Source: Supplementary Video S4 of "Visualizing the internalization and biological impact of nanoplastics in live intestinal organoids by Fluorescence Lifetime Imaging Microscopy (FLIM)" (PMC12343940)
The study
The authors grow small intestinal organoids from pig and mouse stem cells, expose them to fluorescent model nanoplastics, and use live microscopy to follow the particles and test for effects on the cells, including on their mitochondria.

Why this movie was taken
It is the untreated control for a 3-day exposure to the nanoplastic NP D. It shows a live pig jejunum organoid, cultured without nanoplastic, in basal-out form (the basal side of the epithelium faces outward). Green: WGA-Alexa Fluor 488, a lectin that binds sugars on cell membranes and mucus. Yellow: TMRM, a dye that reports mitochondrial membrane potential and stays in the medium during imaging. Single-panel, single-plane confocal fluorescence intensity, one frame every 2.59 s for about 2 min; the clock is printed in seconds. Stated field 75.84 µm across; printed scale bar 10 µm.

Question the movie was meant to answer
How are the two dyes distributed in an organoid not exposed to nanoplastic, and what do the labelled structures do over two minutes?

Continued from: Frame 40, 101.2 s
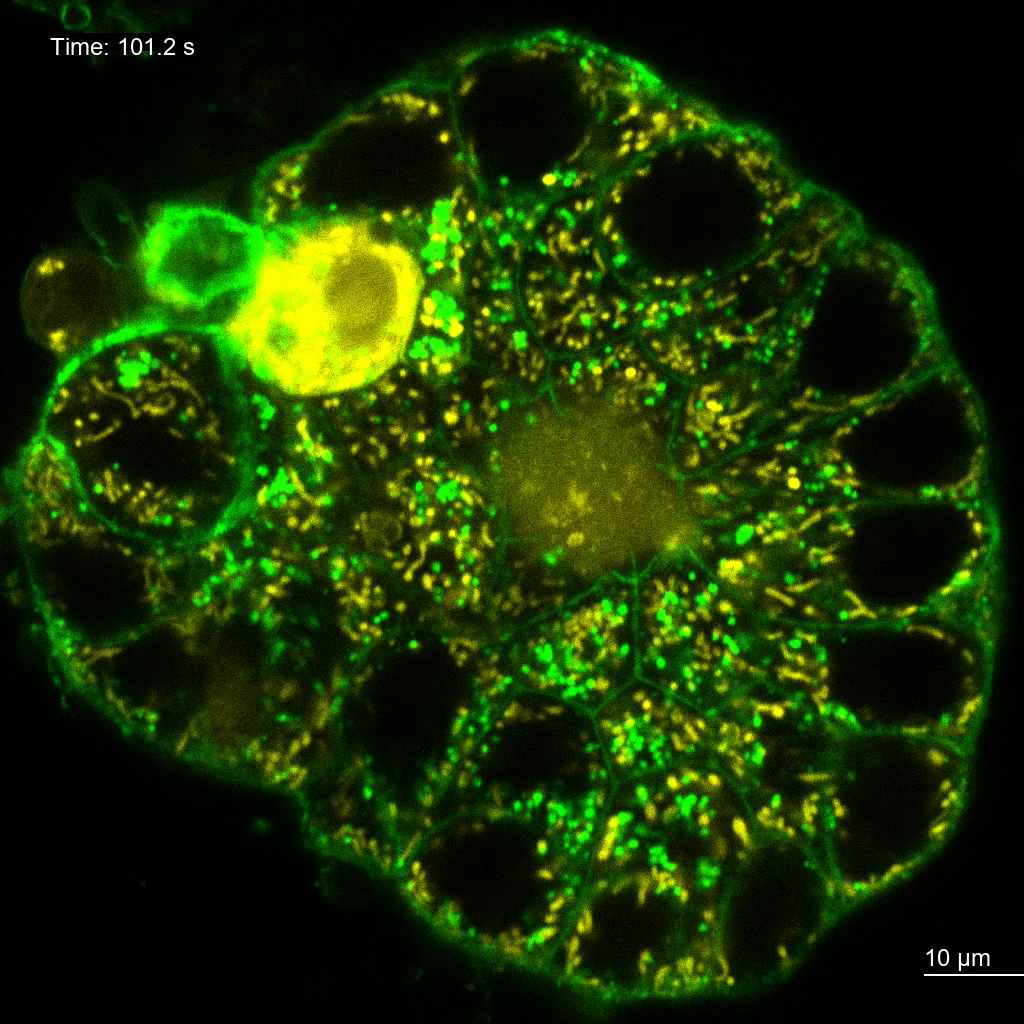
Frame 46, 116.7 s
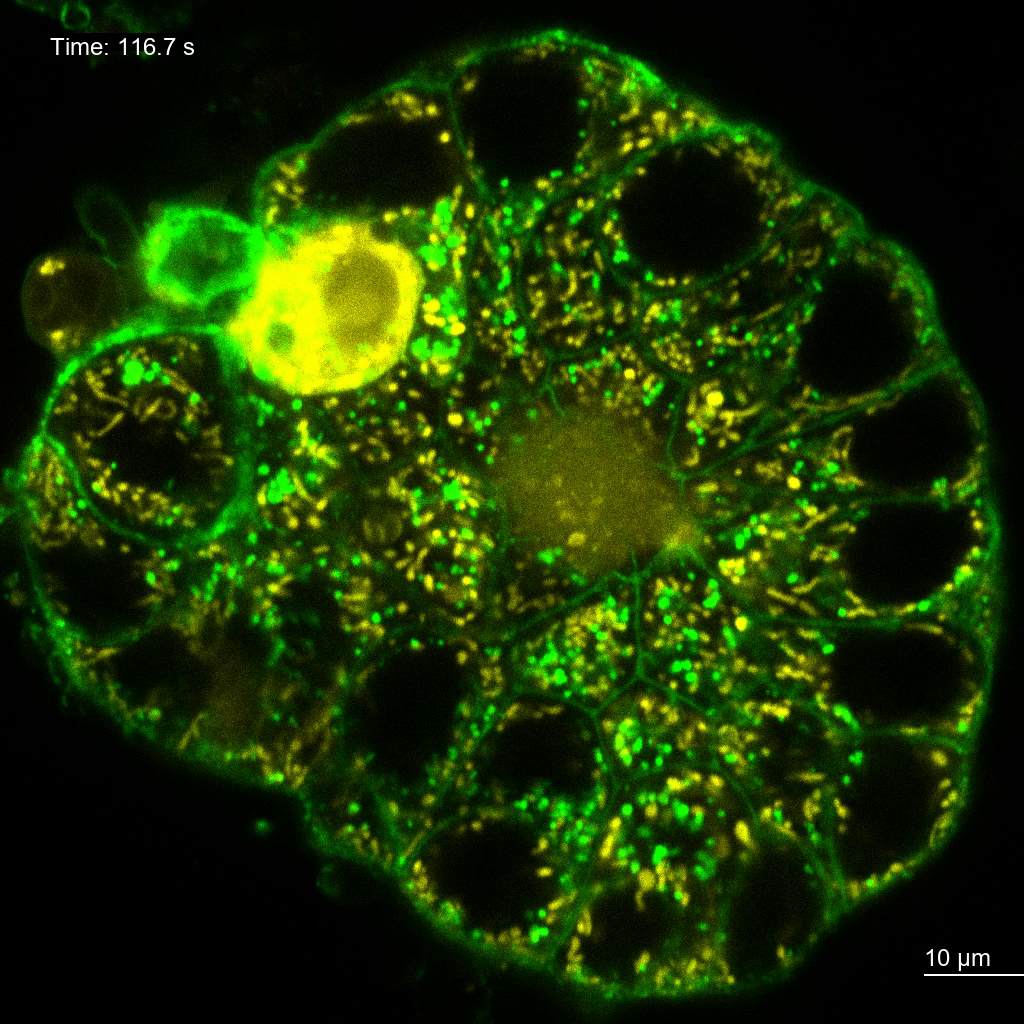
The affected cell stays in its diffuse-TMRM state, still without rupture or recovery, so its loss of TMRM concentration in distinct mitochondria has now lasted about 30 s. Its nuclear and cytoplasmic signals fall by only about one per cent, so the plasma membrane still retains the dye. The WGA-tinted patches remain largely where they were. The round TMRM-poor compartment looks crisper than at 101 s, but it is the same structure, about 2.2 µm across and with the same contrast, so it has not measurably swollen or fused; overlying vesicles or focus may change how clear it looks. The cell's outline is likewise steady and the nucleus varies only within what focus could produce, giving no sign of the swelling that would precede lysis.

Neighbouring cells remain active. The large rounded cell shows curled, threadlike mitochondria while its WGA cluster loosens into one body with smaller vesicles beside it. In a cell just basal to the lumen-bordering pair, clumped WGA vesicles open into a ring, perhaps around an organelle, or by chance. Many bright luminal specks fade, while one near the edge has kept its place to within a few tenths of a micrometre since the start, so that one may adhere to the apical surface.

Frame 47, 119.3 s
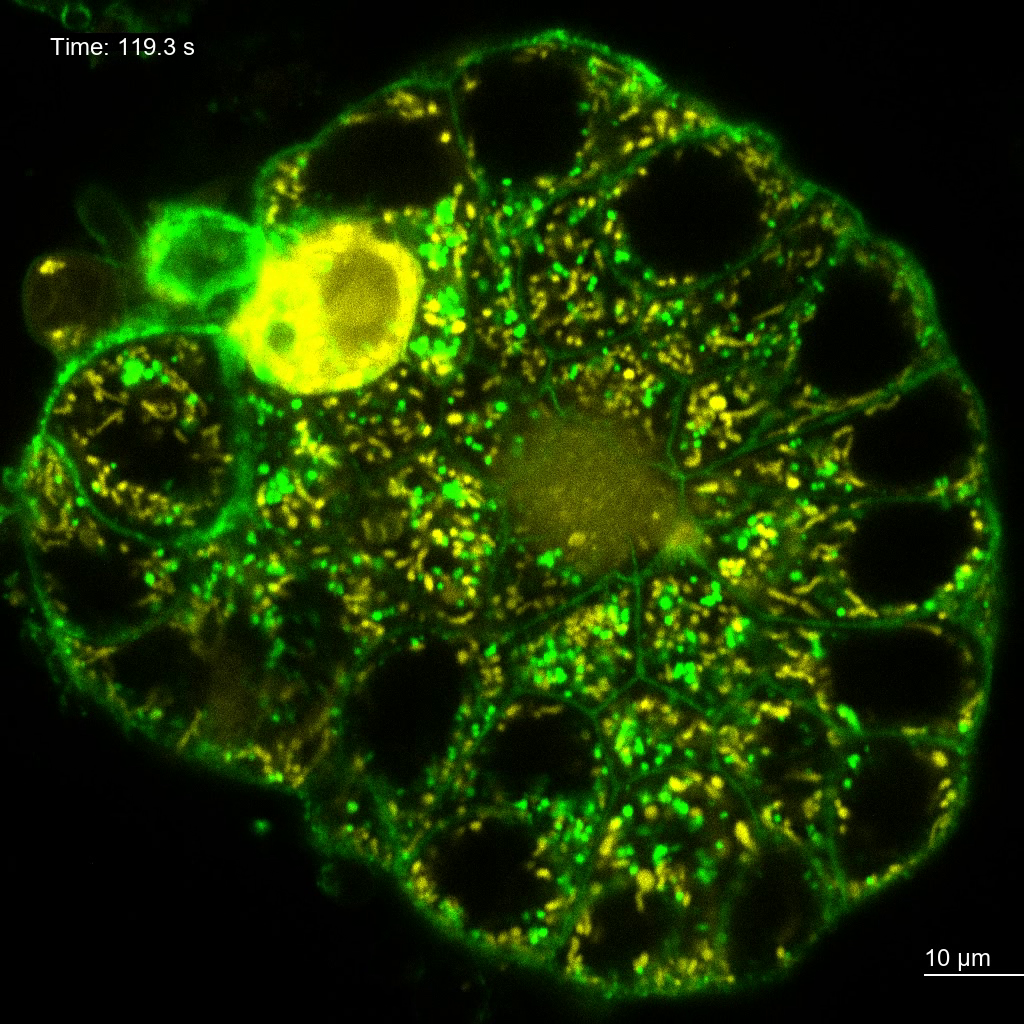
Over this final 2.6 s step, the epithelial cells make only small organelle adjustments. Many TMRM-loaded threads in the columnar cells beside the lumen can be matched one to one, keeping shape and orientation, while small WGA vesicles shift mostly by a micrometre or less. The larger rearrangements seen over 15 s are therefore probably built from many short steps, which fits confined jostling with occasional motor-driven runs. The WGA ring in the cell basal to the lumen-bordering pair already looks less regular, favouring chance grouping over a stable coat around an organelle.

The affected cell stays diffuse and intact, and its TMRM-poor compartment keeps its size. In the lumen, the speck near the apical edge again holds position, consistent with adhesion.

The untreated baseline thus includes energized, mobile organelles, but also one cell that lost the contrast between mitochondrial and cytosolic TMRM without nanoplastic. Mitochondrial failure is a probable but unproven cause, and a similar isolated event in a treated organoid would not by itself show toxicity.

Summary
This untreated jejunal organoid is a closed epithelium with nuclei toward the outer, basal side and organelle-rich cytoplasm toward a small lumen. WGA marks cell borders and vesicles, probably endosomes and lysosomes. TMRM gathers in mitochondria with a negative membrane potential.

From 0 to 119 s, most cells keep their outlines and nuclei in place while mitochondria and vesicles reshuffle, probably through motor transport and random jostling. Mobility differs by cell: the large rounded cell remixes most, while basal rims and the later-affected cell move least, so crowding is only part of the explanation.

One cell beside a heavily WGA-labelled, probably damaged cell departs from this. Its nucleus is slightly hazy at the start and its diffuse TMRM rises from about 31 to 39 s onward, doubling in the nucleus between 47 and 62 s and climbing most steeply from 62 to 78 s. By about 86 s the cytoplasm is nearly uniform, and the level then holds to 119 s without visible rupture or swelling. The nucleus brightens about ninefold and the whole cell at least threefold. Mitochondria never visibly dim; they lose contrast against the cytosol. Partial, then deeper depolarization is probable, but release of quenched dye, added uptake or failed dye export must explain the overall brightening. The change does not visibly spread.

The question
The movie answers this clearly for distribution and partly for dynamics. At 0 s, WGA labels the basal surface, lateral borders and many puncta; TMRM labels mitochondrial rods and threads, with a diffuse signal in the lumen. Most nuclei are dark. From 0 to 119 s, organelles rearrange while the epithelium holds its shape, and mitochondria outside the affected cell keep TMRM. Most organelles move less than a micrometre per 2.6 s frame. In one cell, TMRM becomes diffuse between about 35 and 86 s. A single plane cannot separate fusion, fission or transport from focal crossings, and one organoid cannot show how common such failures are.

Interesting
One cell changes its TMRM distribution over about 50 s, beside a probably dying cell. It could be a spontaneous or light-induced mitochondrial failure, or a plasma membrane or efflux change. In neurons an uncoupler makes TMRM leave mitochondria while whole-cell fluorescence rises, but spontaneous rises insensitive to the uncoupler also occur and are followed by apoptosis (PMC3587568); light acting on TMRM can itself generate oxidants that open the mitochondrial permeability pore (PMC9146742). The paper's companion movie of a nanoplastic-exposed organoid, imaged at the same interval, shows no comparable rise. I am sure of the redistribution and unsure of the cause. Vary the light dose and TMRM concentration, add FCCP and an efflux inhibitor, and image an independent plasma-membrane-potential dye and a death marker.

The affected cell contains a round, TMRM-poor compartment about 2.2 µm across, discernible from about 57 s, clear from 62 to 67 s and constant in size to 119 s. It was probably there earlier and revealed as the cytosol filled. It could be a vacuole or large endosome; my confidence in its identity is low. Z-stacks with LAMP1 or a fluid-phase tracer would test it.

The lumen holds a diffuse TMRM-channel signal but little WGA, as it also does in the companion nanoplastic-exposed organoid. Apical export with a tight barrier is possible, as is autofluorescence; my confidence is low to moderate. Compare dye-free organoids, lifetime measurements and P-glycoprotein inhibition.

